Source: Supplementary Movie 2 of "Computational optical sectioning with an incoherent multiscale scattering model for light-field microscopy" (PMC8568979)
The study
The authors develop computational models for reconstructing 3D volumes from light-field microscopy (LFM), in which one camera snapshot records a whole volume, and test them in zebrafish, Drosophila and mice.

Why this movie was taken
It films the beating heart of a living zebrafish larva in two colour channels at 25 Hz. The line is probably Tg(flk:EGFP; gata1:DsRed), used in the paper for vasculature and blood flow, in anaesthetised larvae 4-5 days old held in agarose. Green to yellow-white is then probably flk:EGFP (vasculature) and magenta gata1:DsRed (blood cells); the frames do not name the markers. Panels are 3D renderings labelled by reconstruction method: two traditional LFM methods ([14], [29]), multiscale with ideal PSF (point spread function), multiscale with calibrated PSF, and multiscale plus scattering with calibrated PSF. The opening shows one large volume carrying both traditional labels; the last frame shows all five, each in an oblique and a side view. Colour bars differ between panels. Play speed is x0.5; the clock reads 0.00 s in the first frame and 3.98 s in the last, and may restart between sections. Scale bar 60 µm.

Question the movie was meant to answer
How does the choice of reconstruction model affect the appearance of the same beating heart and its moving cells?

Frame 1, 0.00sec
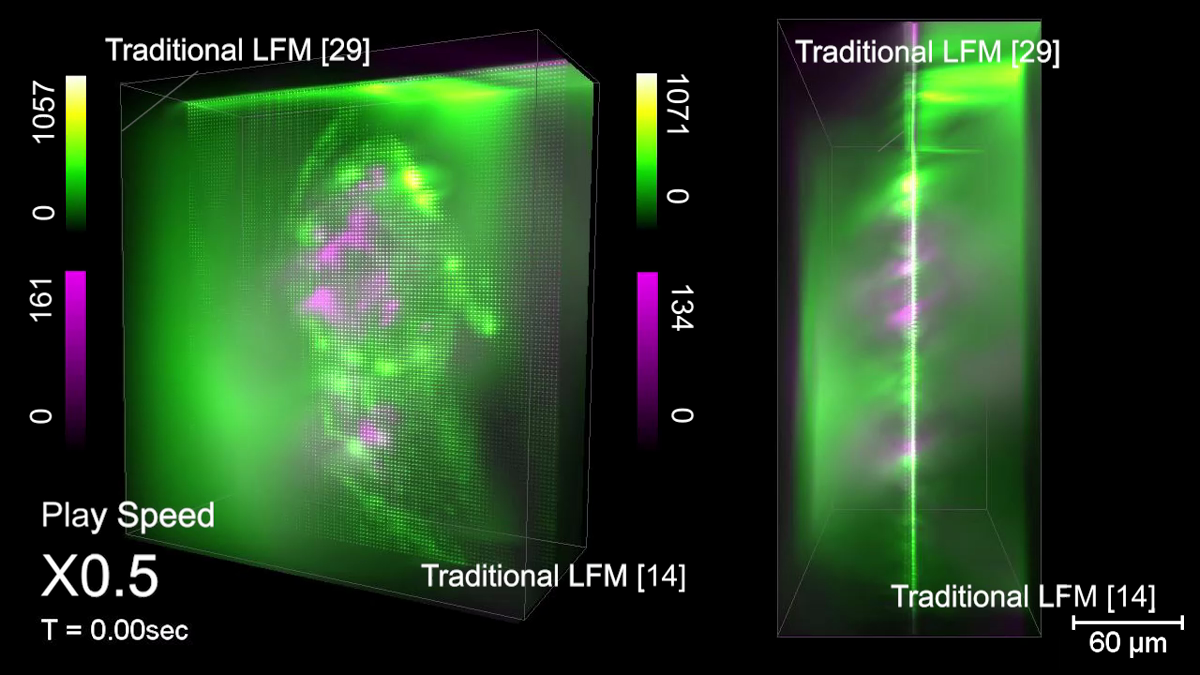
The heart of a zebrafish larva is a two-chambered pump: the thin-walled atrium fills from the veins and pushes blood through the atrioventricular valve into the muscular ventricle, which ejects it toward the gills and body. The line is probably flk:EGFP; gata1:DsRed, so EGFP would mark the endocardium, the endothelial sheet lining the chambers, and DsRed the red cells inside. The myocardium that generates force would be unlabelled, its contraction read from the movement of its lining and blood. Larval zebrafish hearts typically beat about two to three times per second, so 25 volumes per second should sample each beat roughly ten times. The experiment asks how faithfully each reconstruction model recovers that fast motion in depth.

Here the endocardium appears as a broken, elongated outline with brighter patches, perhaps folds or thicker regions of lining. It encloses several DsRed clusters, with another near its lower end, so blood occupies the lumen, but single red cells are not resolved. One instant cannot reveal the phase of the beat, and I cannot securely tell atrium from ventricle. The regular grid and the thin bright sheet in the side view are reconstruction artefacts at the focal plane, and the surrounding haze is largely unresolved background, so neither should be read as tissue.

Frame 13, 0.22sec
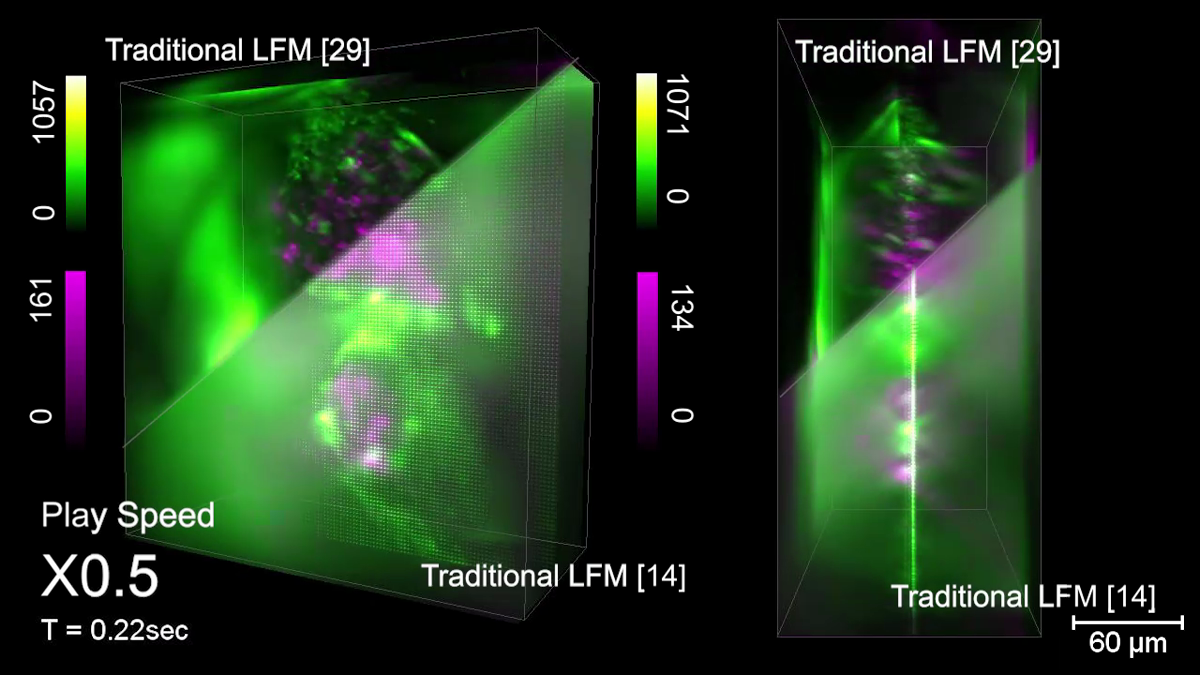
The two chambers pump in alternation, and this interval covers about half of one beat. By 0.06 s the upper chamber has lost most of its DsRed blood while the lower one has filled. By 0.10 s the upper lining has drawn in to a compact, brighter outline, probably because contracting myocardium bunches the endocardium. The upper chamber then refills by 0.18 s while the lower still holds most of its blood, and by 0.22 s the lower chamber has narrowed and lost blood.

Upper refilling before the lower has emptied suggests a separate venous supply, so the upper chamber is probably the atrium and the lower the ventricle, joined at the EGFP-rich waist, a likely atrioventricular canal. The reverse assignment remains possible because no valve or outflow is resolved.

The cycle has not closed: at 0.22 s the atrium is full and the ventricle is ejecting, the opposite half of the beat from the start, so one beat must last clearly longer than 0.22 s. The finer blood specks across the advancing diagonal reflect the switch to method [29], not dispersing cells.

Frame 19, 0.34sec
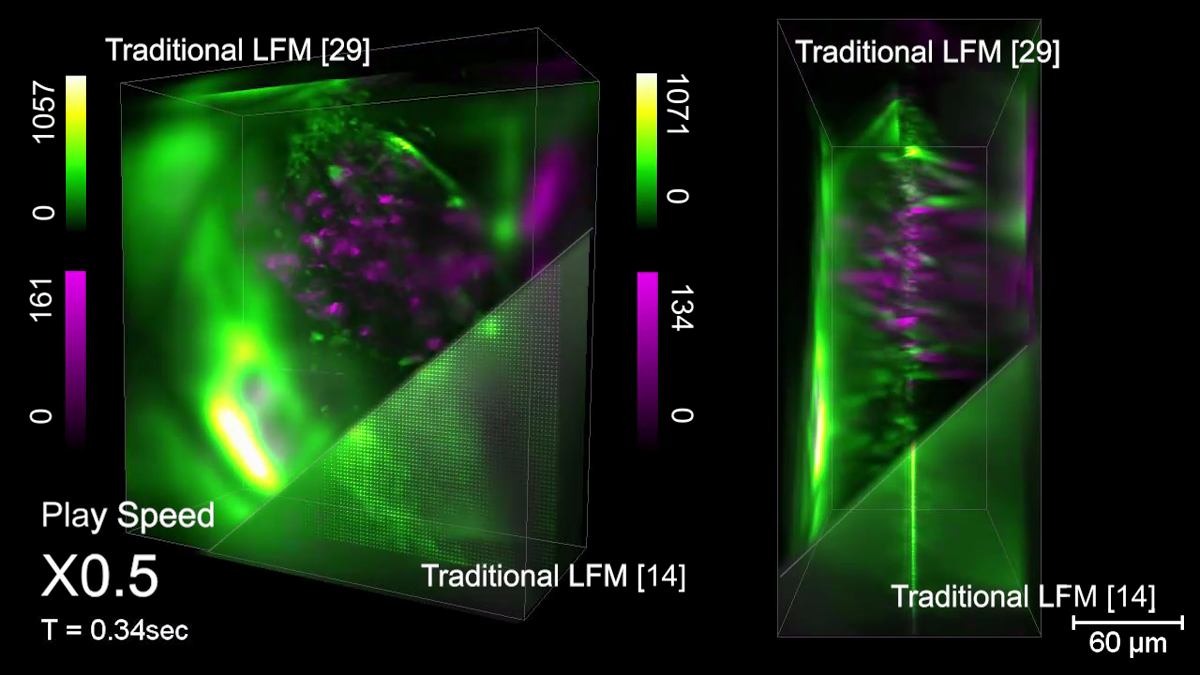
The lower chamber completes its contraction while the upper one stays full, as expected if this is ventricular systole with the atrioventricular valve shut. Its DsRed blood shrinks to a small core by 0.26 s and is almost gone by 0.30 s, when the lining has lost its open outline. The upper chamber holds DsRed throughout, and its brightest specks barely shift from 0.26 to 0.34 s, suggesting a filled, nearly still chamber. This supports the atrium-above assignment and gives no sign of backflow, although the outflow itself is not resolved.

The upper chamber emptied by 0.06 s and has not visibly done so again by 0.34 s, so the period exceeds about 0.28 s, or fewer than roughly 3.6 beats per second.

A DsRed patch beside the EGFP-bright structure at the volume's edge fades between 0.26 and 0.30 s, in step with the emptying ventricle. It is therefore probably deep ventricular blood, although method [29] places depth unreliably there; a neighbouring vessel is less likely.

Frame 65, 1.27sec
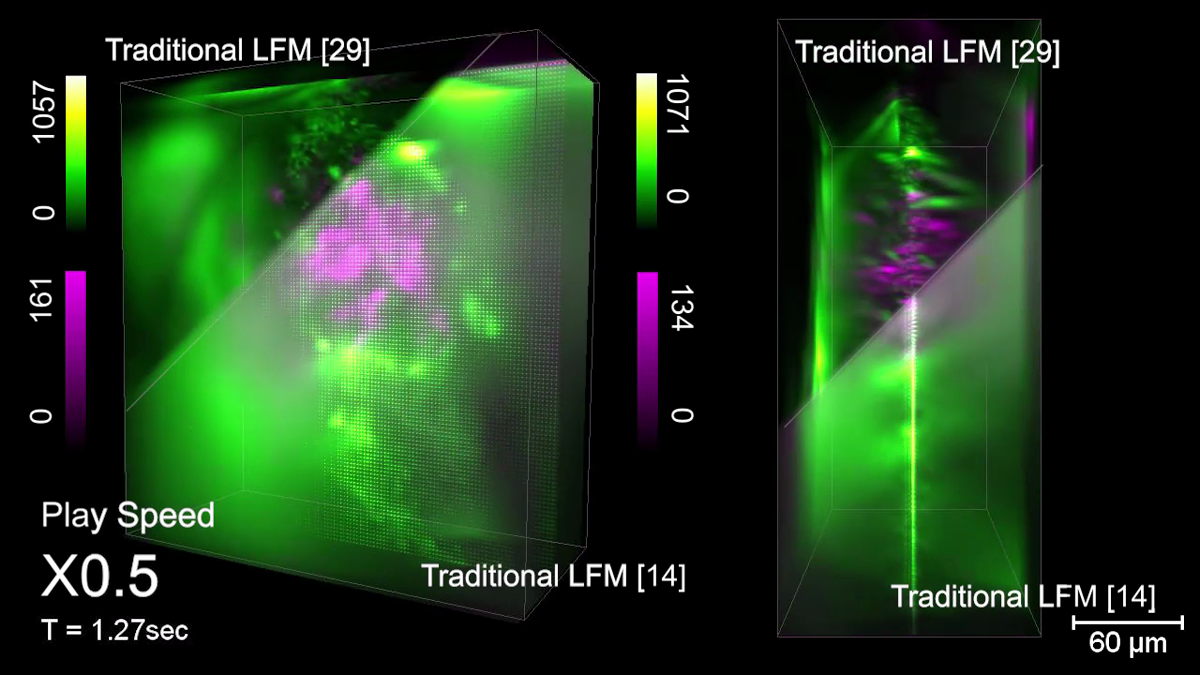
The two chambers keep alternating, and longer sampling now gives the rhythm. At 0.50 s the upper lining has drawn in and lost much of its DsRed, while blood fills the lower chamber. At 0.62 s the upper outline has reopened with the lower still full, and by 0.78 s the upper is packed and the lower almost empty, as at 0.34 s. The sequence repeats: the lower fills at 0.94 s, both hold blood at 1.11 s, and the upper is full again at 1.27 s. The period is therefore about 0.44–0.49 s, just over two beats per second, so 25 volumes per second sample each beat eleven or twelve times.

The deeper DsRed patch keeps filling and emptying with the lower chamber. This supports reading it as part of that ventricle's lumen, since an outflow tract should fill as the ventricle empties. The coarse blood clumps at 1.27 s reflect method [14], not aggregation.

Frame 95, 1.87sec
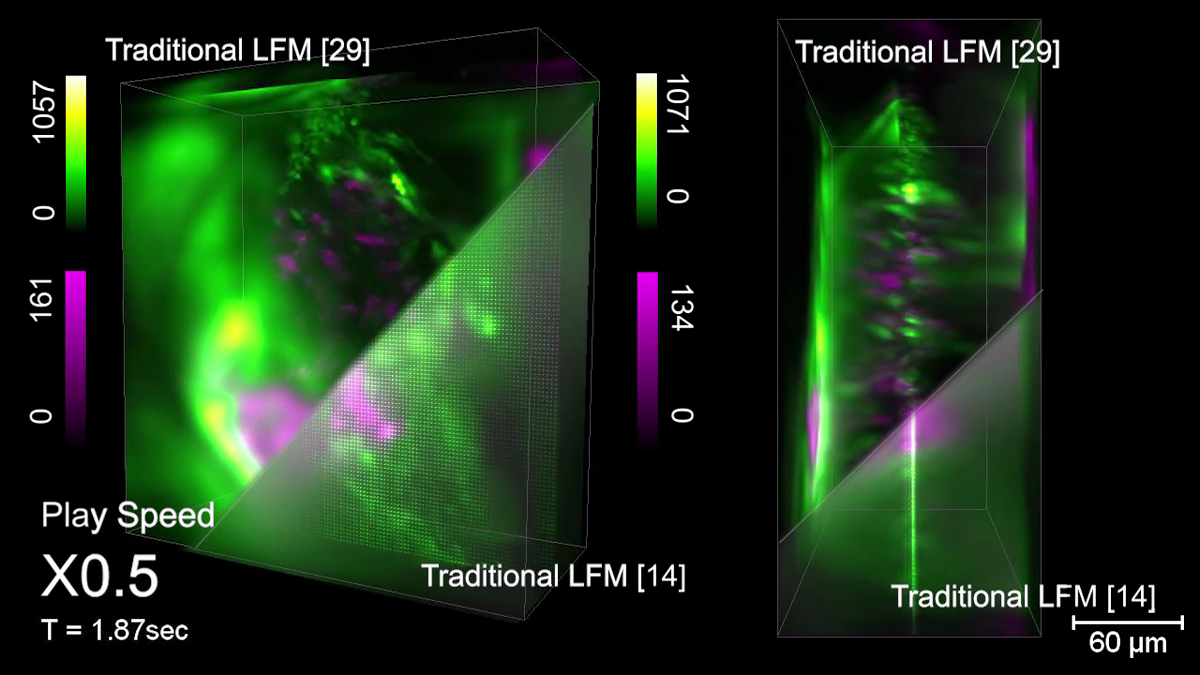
The heart completes another beat and begins the next. The upper chamber, probably the atrium, is packed with DsRed blood at 1.35 s; by 1.47 s its lining has shrunk to a small bright ring and blood fills the lower chamber, so it empties within 0.12 s. By 1.59 s the atrium has largely refilled while the ventricle still holds a smaller core of blood, gone by 1.67 s. At 1.87 s the atrial blood has thinned and the ventricle is filling again, consistent with my 0.44–0.49 s period.

The EGFP-rich floor of the atrium moves toward the ventricle between 1.59 and 1.75 s, while EGFP-positive spots beside the heart stay put. Inflowing venous blood probably stretches the floor down, since it starts to move as blood re-enters the atrium and keeps moving after the ventricle has emptied at 1.67 s. The contracting ventricle may also pull on the atrioventricular junction, as in mammalian hearts; the timing alone cannot separate the two.

The deeper DsRed patch, absent at 1.75 s, returns with ventricular filling, supporting its reading as ventricular lumen.

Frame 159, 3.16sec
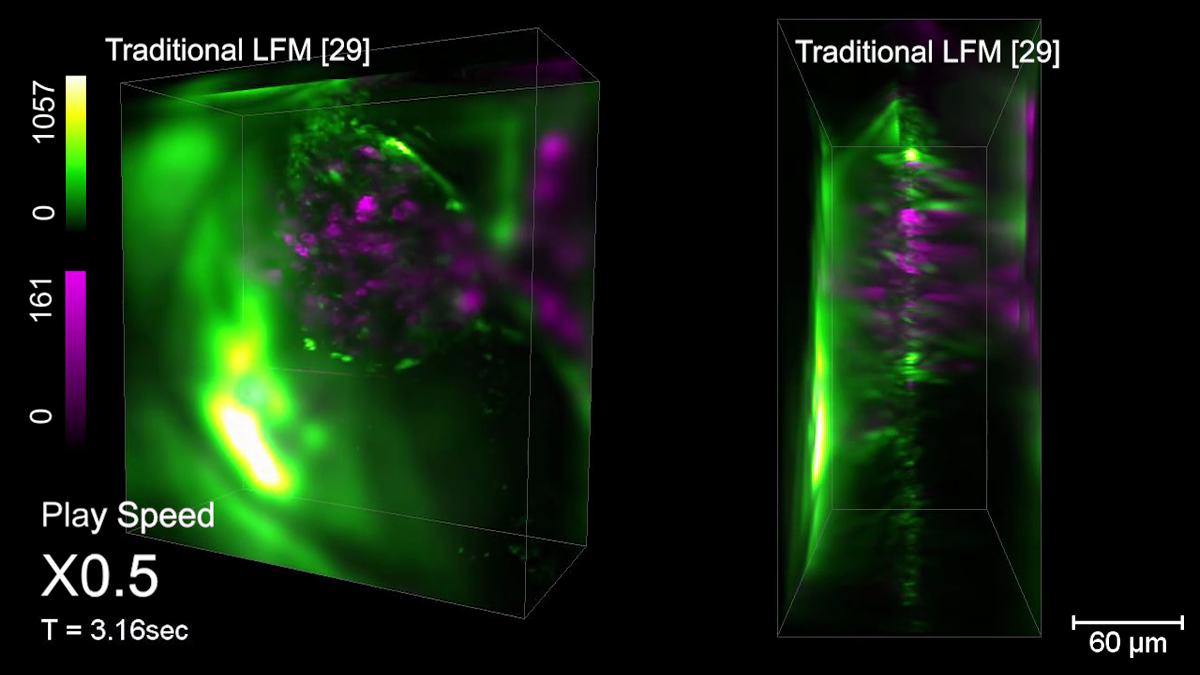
The heart keeps its two-stroke rhythm. The probable ventricle holds a shrinking core of DsRed blood at 2.07, 2.51 and 2.95 s, and is almost or fully empty at 2.71 and 3.16 s, when the atrium is round and packed. Each 0.44 s step lands slightly earlier in the beat, with a little more blood left in the core, so the period is just longer, about 0.46 s (roughly 2.2 beats per second).

The EGFP-bright structure beside the deep DsRed patch cups that blood at 2.31 s, then becomes compact and much brighter as the patch vanishes. It is therefore probably ventricular endocardium crowded together by contracting myocardium, although light from unresolved depths may accumulate at the volume's edge. Each time the ventricle empties, the atrial floor again lies closer to it, but the atrium is filling at the same time, so this repeat does not tell pulling from stretching.

DsRed blobs persist on the atrium's far side, and at 3.16 s a diffuse DsRed band links them to it. This is probably the venous inlet I inferred earlier, but these samples are too widely spaced to follow cells or show flow direction.

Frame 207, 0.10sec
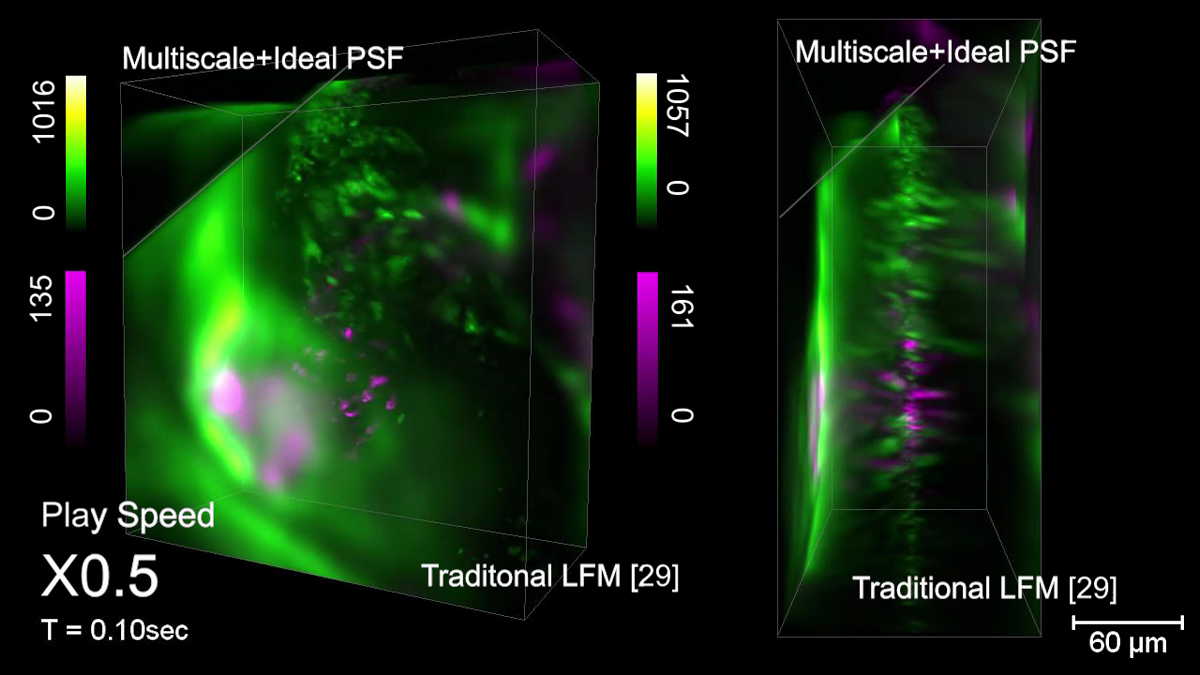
The heart completes its last beats in this section with an unchanged rhythm. The atrium is packed at 3.16 and 3.64 s and squeezed down at 3.32 and 3.80 s with the ventricle full. Frames 0.48 s apart almost match, but the ventricular core is slightly smaller at 3.96 than at 3.48 s, so a period just under 0.48 s still fits.

The ventricle does not empty uniformly. Shallow DsRed spots and the deep patch fill together, but by 3.48 and 3.96 s the shallow spots are nearly gone while EGFP-positive lining still encloses a deep core. The contracting wall probably narrows the lumen toward that core, though heart motion could also carry blood out of the sharply resolved plane. A DsRed blob beside the compact lining at 3.64 s could be blood leaving, a remnant or early refilling.

At 0.10 s the clock has restarted, and the contracted atrium and filled ventricle match the earlier 0.10 s, so this is probably the same beat replayed. Haze vanishing in the corner reflects the ideal-PSF multiscale reconstruction, not tissue loss.

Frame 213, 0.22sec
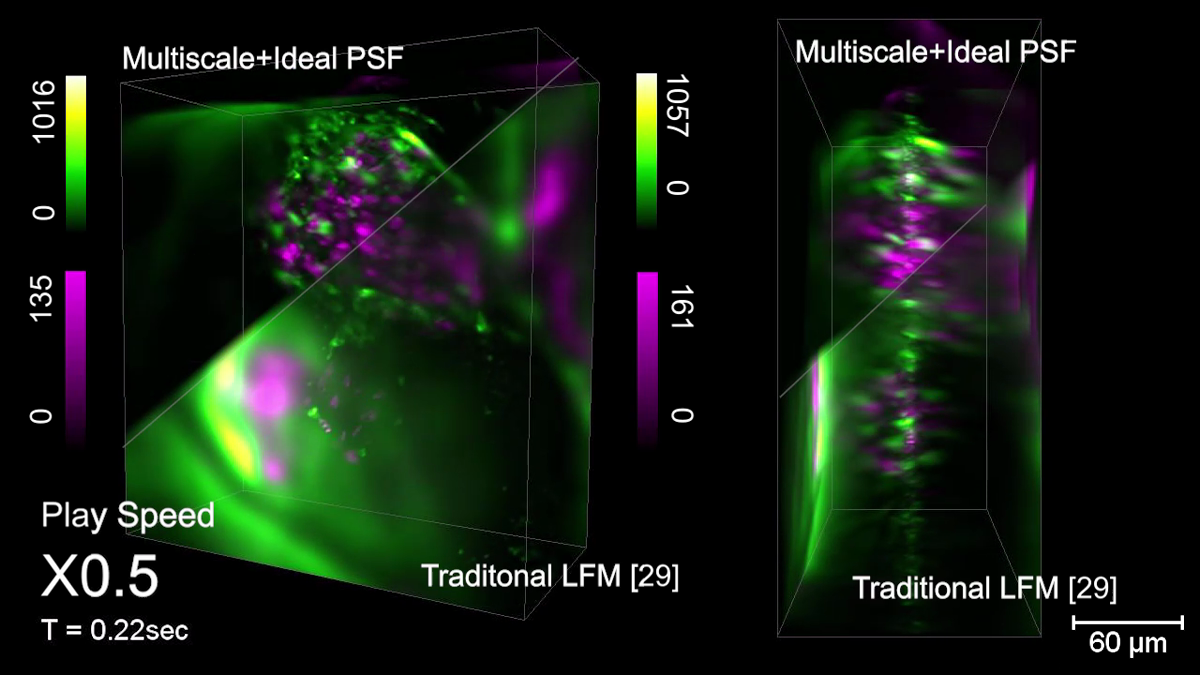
The atrium relaxes and refills from its venous side while the ventricle only begins to squeeze. At 0.10 s the atrial endocardium is bunched into strands around little DsRed blood. By 0.14 s blood reappears, mostly along the wall facing the probable venous inlet, and by 0.18 s it reaches the opposite wall as the lining rounds out. At 0.22 s the chamber is packed. This directional filling is the best evidence so far for the inlet and for calling this chamber the atrium. The last brightening is partly the ideal-PSF reconstruction, whose specks could be single red cells or small groups.

The ventricle stays full through 0.14 s; its deep blood then gathers into a compact core by 0.22 s as shallow spots thin. Atrial filling therefore starts before obvious ventricular narrowing, so the junctional pull I proposed probably does not initiate it. Venous pressure and elastic recoil of the relaxing wall are likelier starters, with the pull perhaps adding later filling.

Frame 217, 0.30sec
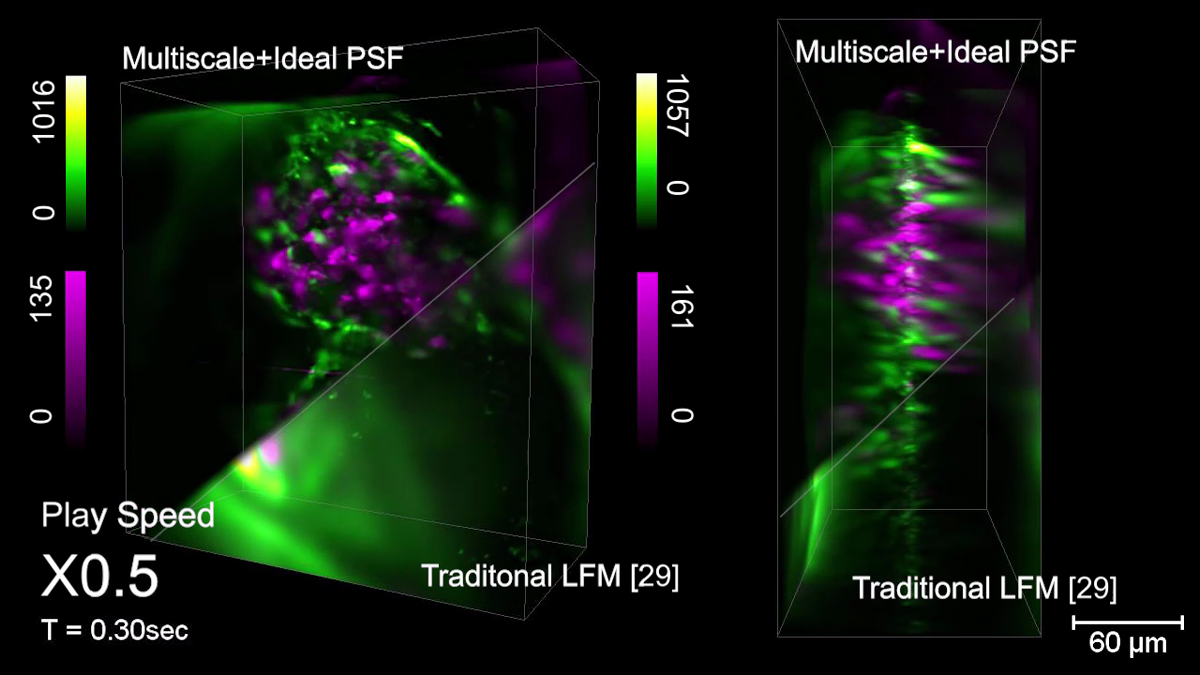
The ventricle approaches the end of systole while the filled atrium stretches toward it. Scattered shallow DsRed spots at 0.22 s have almost gone by 0.26 s, while the deep blood persists as a narrowed, two-lobed column. By 0.30 s only a small core remains beside compact EGFP-bright lining, as if the contracting wall empties the shallower lumen first. The sweep into ideal-PSF rendering hides some traditional signal here, so the remnant's size is uncertain.

The atrial floor drops steadily, by roughly 15–20 µm, while the opposite EGFP-bright wall stays nearly fixed, and DsRed cells occupy the added space. The floor moves further than the ventricular inlet below it, so the atrium mainly widens downward. Venous inflow distending a relaxed wall explains this most simply, though pull from the contracting ventricle could add to it.

Below the floor, a thin EGFP-positive strand reaches toward the ventricle, probably the atrioventricular canal or collapsed ventricular lining. No blood stream is seen returning through it, but the valve remains unresolved.

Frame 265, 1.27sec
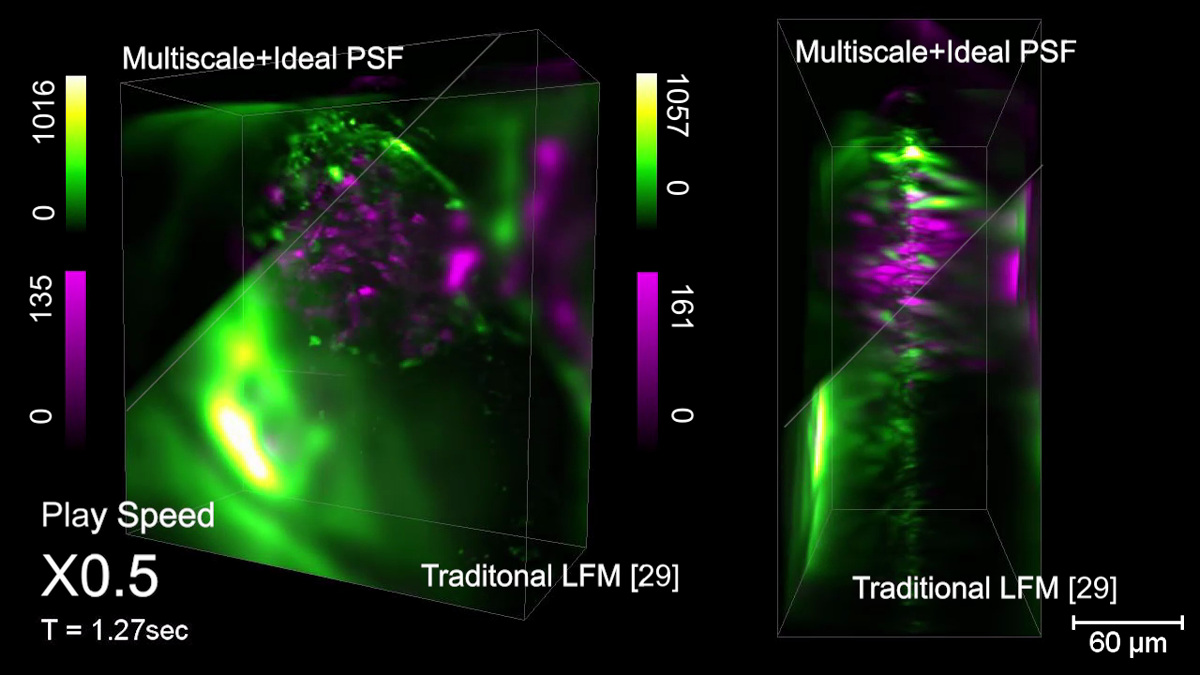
The heart runs through two more beats, and the ideal-PSF model now reveals blood crossing between its chambers. At 0.94 s, as atrial blood thins, a DsRed streak spans the EGFP-lined waist into the ventricle, the clearest support yet for this being the atrioventricular canal, although one sample cannot prove direction. The ventricle is packed at 0.62 s and still holds blood at 1.11 s. By 0.78 s its lining has collapsed to a small, blood-free ring while the atrium is full.

A thin EGFP arc lies outside the blood at 0.62 and 1.11 s and beyond the collapsed ring at 0.78 s. It is possibly outer endocardium between muscular ridges, or a faintly fluorescent heart surface; the unlabelled gap may be myocardium.

Beside the empty ventricle at 0.78 s, the ideal-PSF model shows only a dim, diffuse EGFP patch where method [29] blazes at 1.27 s. The patch is faint when the ventricle is full, so it probably is ventricular lining gathered at depth during systole; method [29] exaggerates its brightness and misplaces it toward the volume's edge.

